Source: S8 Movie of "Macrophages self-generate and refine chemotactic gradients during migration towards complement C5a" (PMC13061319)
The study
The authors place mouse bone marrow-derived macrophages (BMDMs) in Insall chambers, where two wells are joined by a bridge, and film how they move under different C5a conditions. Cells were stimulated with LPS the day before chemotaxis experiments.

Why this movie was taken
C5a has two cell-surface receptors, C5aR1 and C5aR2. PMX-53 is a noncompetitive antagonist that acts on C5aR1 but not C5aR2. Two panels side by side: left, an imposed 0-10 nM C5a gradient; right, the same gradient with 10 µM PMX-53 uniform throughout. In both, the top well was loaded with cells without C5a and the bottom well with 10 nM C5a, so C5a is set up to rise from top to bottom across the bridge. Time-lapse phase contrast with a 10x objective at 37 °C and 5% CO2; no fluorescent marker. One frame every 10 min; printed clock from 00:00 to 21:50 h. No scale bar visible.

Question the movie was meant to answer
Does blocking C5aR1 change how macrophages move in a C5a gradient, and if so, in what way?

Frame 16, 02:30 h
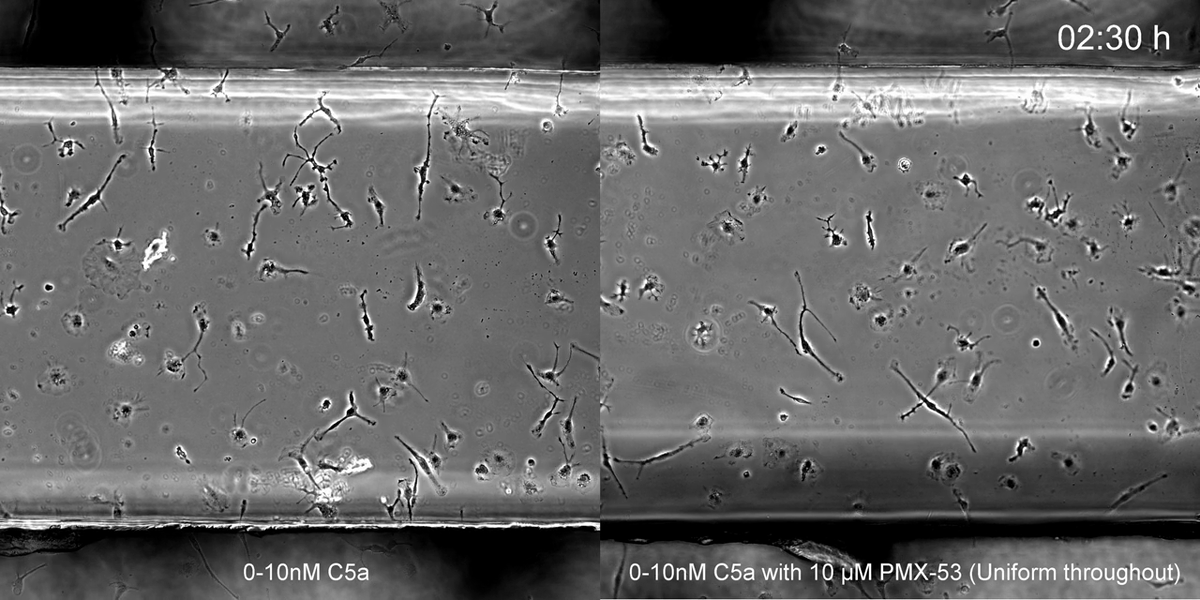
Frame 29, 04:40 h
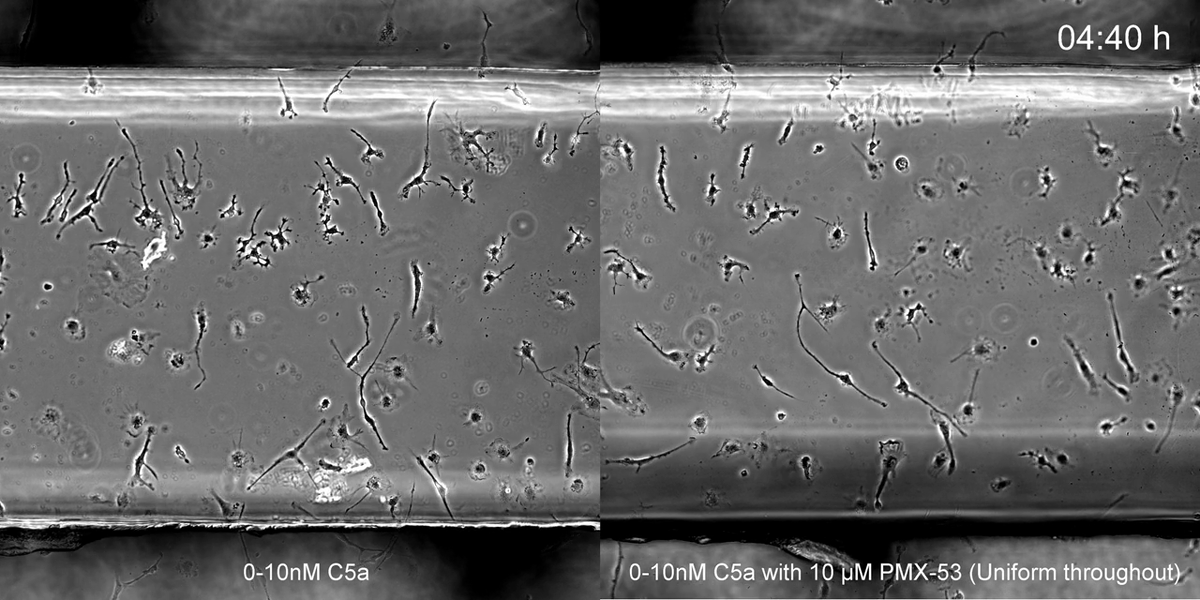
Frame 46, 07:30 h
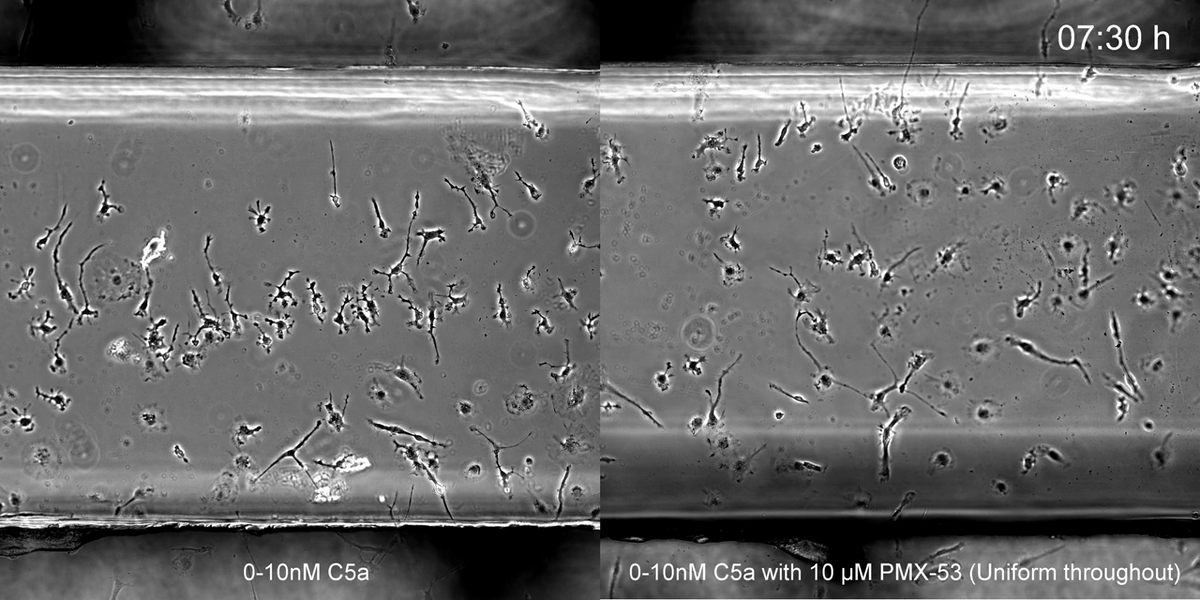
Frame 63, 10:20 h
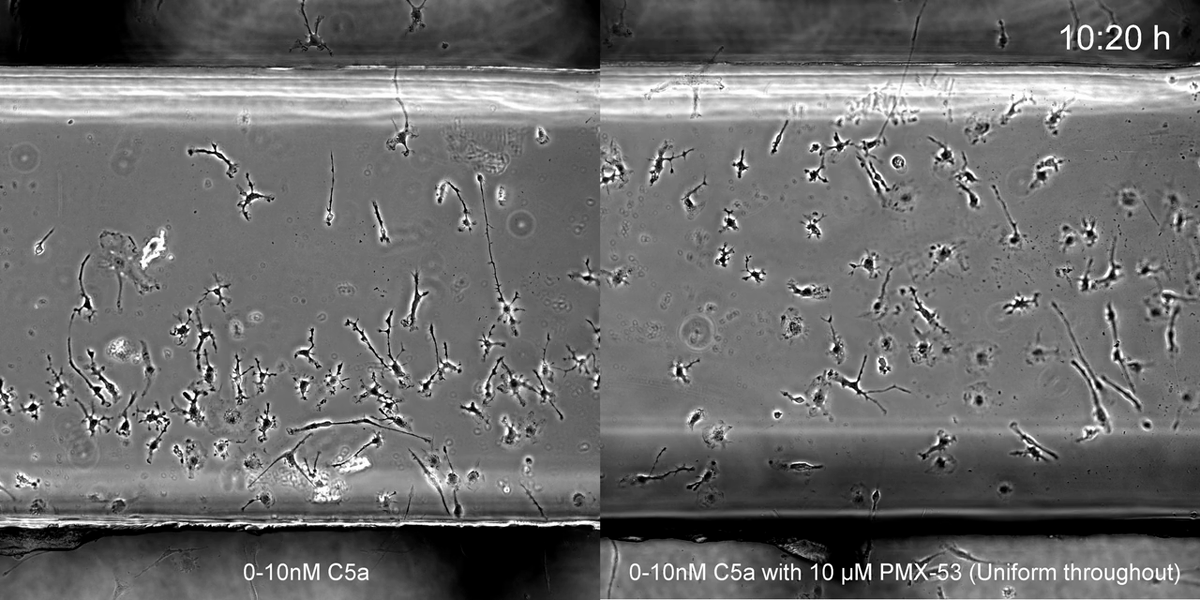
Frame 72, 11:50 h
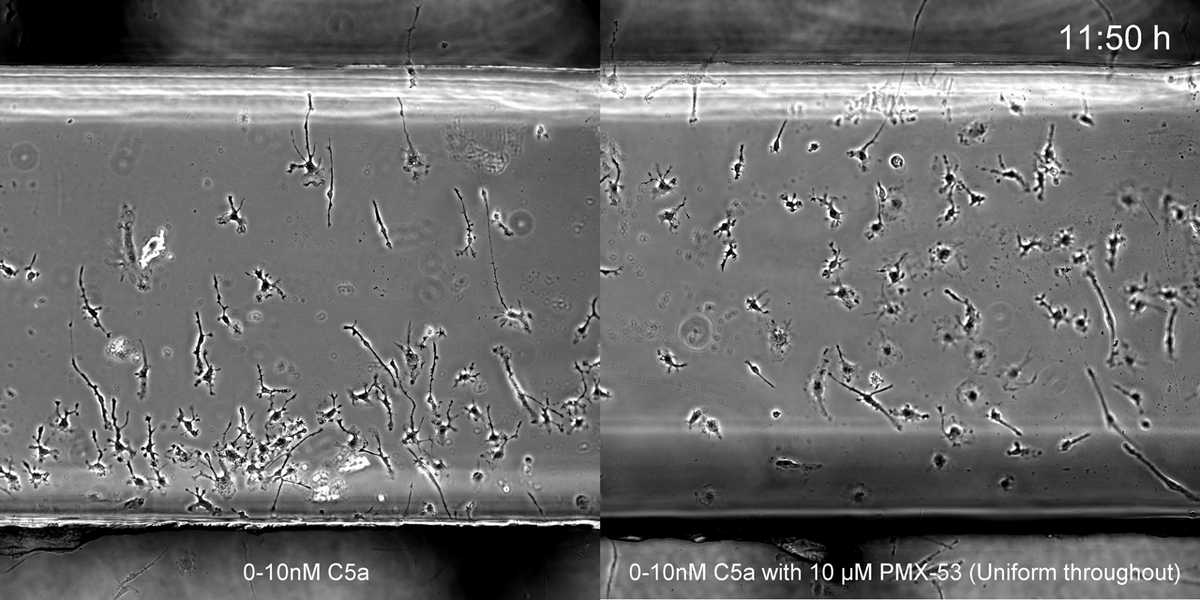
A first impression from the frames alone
A compact travelling band with a cleared wake forms in an imposed gradient that should already steer every cell. Seen: cells near the C5a-free edge gather into a band that crosses the bridge and leaves sparse ground behind. A static gradient across the bridge should bias all cells at once and gives no obvious reason for a compact band starting at the low end. Inference: the cells remove C5a behind and beneath themselves and carry a steep local gradient forward. C5a was not imaged.

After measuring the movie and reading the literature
Macrophages cross a ready-made gradient as a wave
In one filmed chamber with a ready-made attractant gradient, mouse macrophages crossed as a dense moving band, as the source paper already reports; the paper's explanation, that cells remove the attractant and reshape the gradient, is likely but not tested by this movie.

Macrophages were offered a C5a gradient already in place, yet in this chamber they crossed the bridge as a dense band. No C5a was imaged and no non-degradable C5a was used, so the movie shows how the cells move, not why.

In the one C5a field, the band leaves the C5a-free side at about 4 h and reaches the C5a-rich side at about 12 h, at a steady 28 px/h, leaving sparse but not empty ground. Only 4 of 1000 shuffles gave as strong a moving line; in the PMX-53 field over the same hours 961 of 1000 did. A travelling front repeats in 2 of 2 other C5a movies opened, one imposed and one uniform, and is absent in the single no-C5a control. The band is not mainly bridge cells gathering: counts on the bridge rise from 58 to 96, so many cells flow in from the well.

The best explanation is that the cells remove C5a and steepen the gradient as they go, about 75% likely. Its support comes mostly from elsewhere in the paper: a front arises in uniform C5a, where no slope was supplied; BMDMs lower a fluorescent C5a gradient by 6 h; PMX-53 cuts uptake by more than 60%.

Several measurements here do not add support. Cells behind the band (56) drift as fast as cells in it (106), 8.4 against 9.0 px/h, though strong depletion should leave the rear undirected. Cells ahead (70) are slower, 3.4 px/h, but 25 of them still climb, and the PMX-53 field shows a similar difference between the same positions with no band present. Drift rises on the band's arrival in one bridge window of two. A group of cells entering together, followed by fewer, could look much the same, and probably contributes. PMX-53 blocks sensing as well as uptake and cannot decide.

The source paper reports the central finding. It describes the wave in the 0-10 nM gradient, contrasts it with the continuous response expected from a simple gradient, draws the same inference, plots density against position in Fig 1D and simulates it. The principle was shown for Dictyostelium in the same type of chamber in 2016.

What is left is small: the directed wake in this field, and a late, weak band under PMX-53 (7 of 1000 shuffles, window chosen after looking). Each is one field. The observation is real, its explanation is likely but not tested here, and it is the paper's own result.

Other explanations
1. Entry pulse in a fixed gradient: cells leave the well together and cross as a cohort. For: much of the band is inflow, 58 to 96 blobs; band and wake cells move at the same rate, as a cohort followed by fewer cells would. Against: a front also forms with uniform C5a, and BMDMs do deplete C5a. About 17% as main cause; likely a contributor, since S4 with more supply has a fuller wake.
2. Fixed gradient with receptor saturation at the high end. For: slower cells ahead. Against: 25 of 70 cells ahead still climb, and it gives no reason for a compact band from the low end. About 5%.
3. Cell state: cells ahead look flatter, band cells dark and branched (by eye, not counted), so resident cells may be poor migrators. Not excluded; it bears on the cells ahead, not on the existence of the band. Tracking may lose fast cells in the crowd and favour slow ones.
4. Relayed secondary attractant such as LTB4, which the paper allows as an addition. Untested; about 3% as main cause.
5. Drift, illumination or splicing: excluded.

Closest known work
Nearest: PMC13061319 (source, opened): same cells, attractant, chamber, band and inference, quantified from another field. Left as new: only that cells behind the band in this field drift as fast as band cells, and a late band in one PMX-53 field.
PMC4794234 (Tweedy 2016, opened): Fig 7 places evenly spread Dictyostelium on an Insall bridge with an imposed cAMP gradient, measures velocity by position, and shows with a non-degradable analogue that degradation, with saturation near the source, sets who is steered; in its self-generated assays the rear is undirected. Same principle; differs in cell and attractant, and our wake cells stay directed.
PMC7066204 (2020, opened): imposed gradients are altered by cells; theory of wave size and delay.
PMC4196730 (melanoma, opened): serum gradient and uniform serum give similar outward migration in Insall chambers.
PMC5665449 (LPP3; abstract only): raised LPA delays rather than abolishes migration.

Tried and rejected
Claim that the imposed slope hardly steers cells ahead of the band: dropped. PMX-53 gives the same position effect without a band, and 25 of 70 C5a cells ahead still climb. Claim that cells switch on when the band arrives: holds in 1 of 2 bridge windows; resident tracks alone reach only 4-7 px/h with wide errors. Clear loss of direction behind the band: not found. Simple median-background kymograph: contaminated early by bevel brightness; replaced by high-passed masks. First tracker: short tracks (median 9 frames); replaced with gap closing. Per-frame compactness test: 1 of 3 below 0.05. No µm conversion: no scale bar visible.

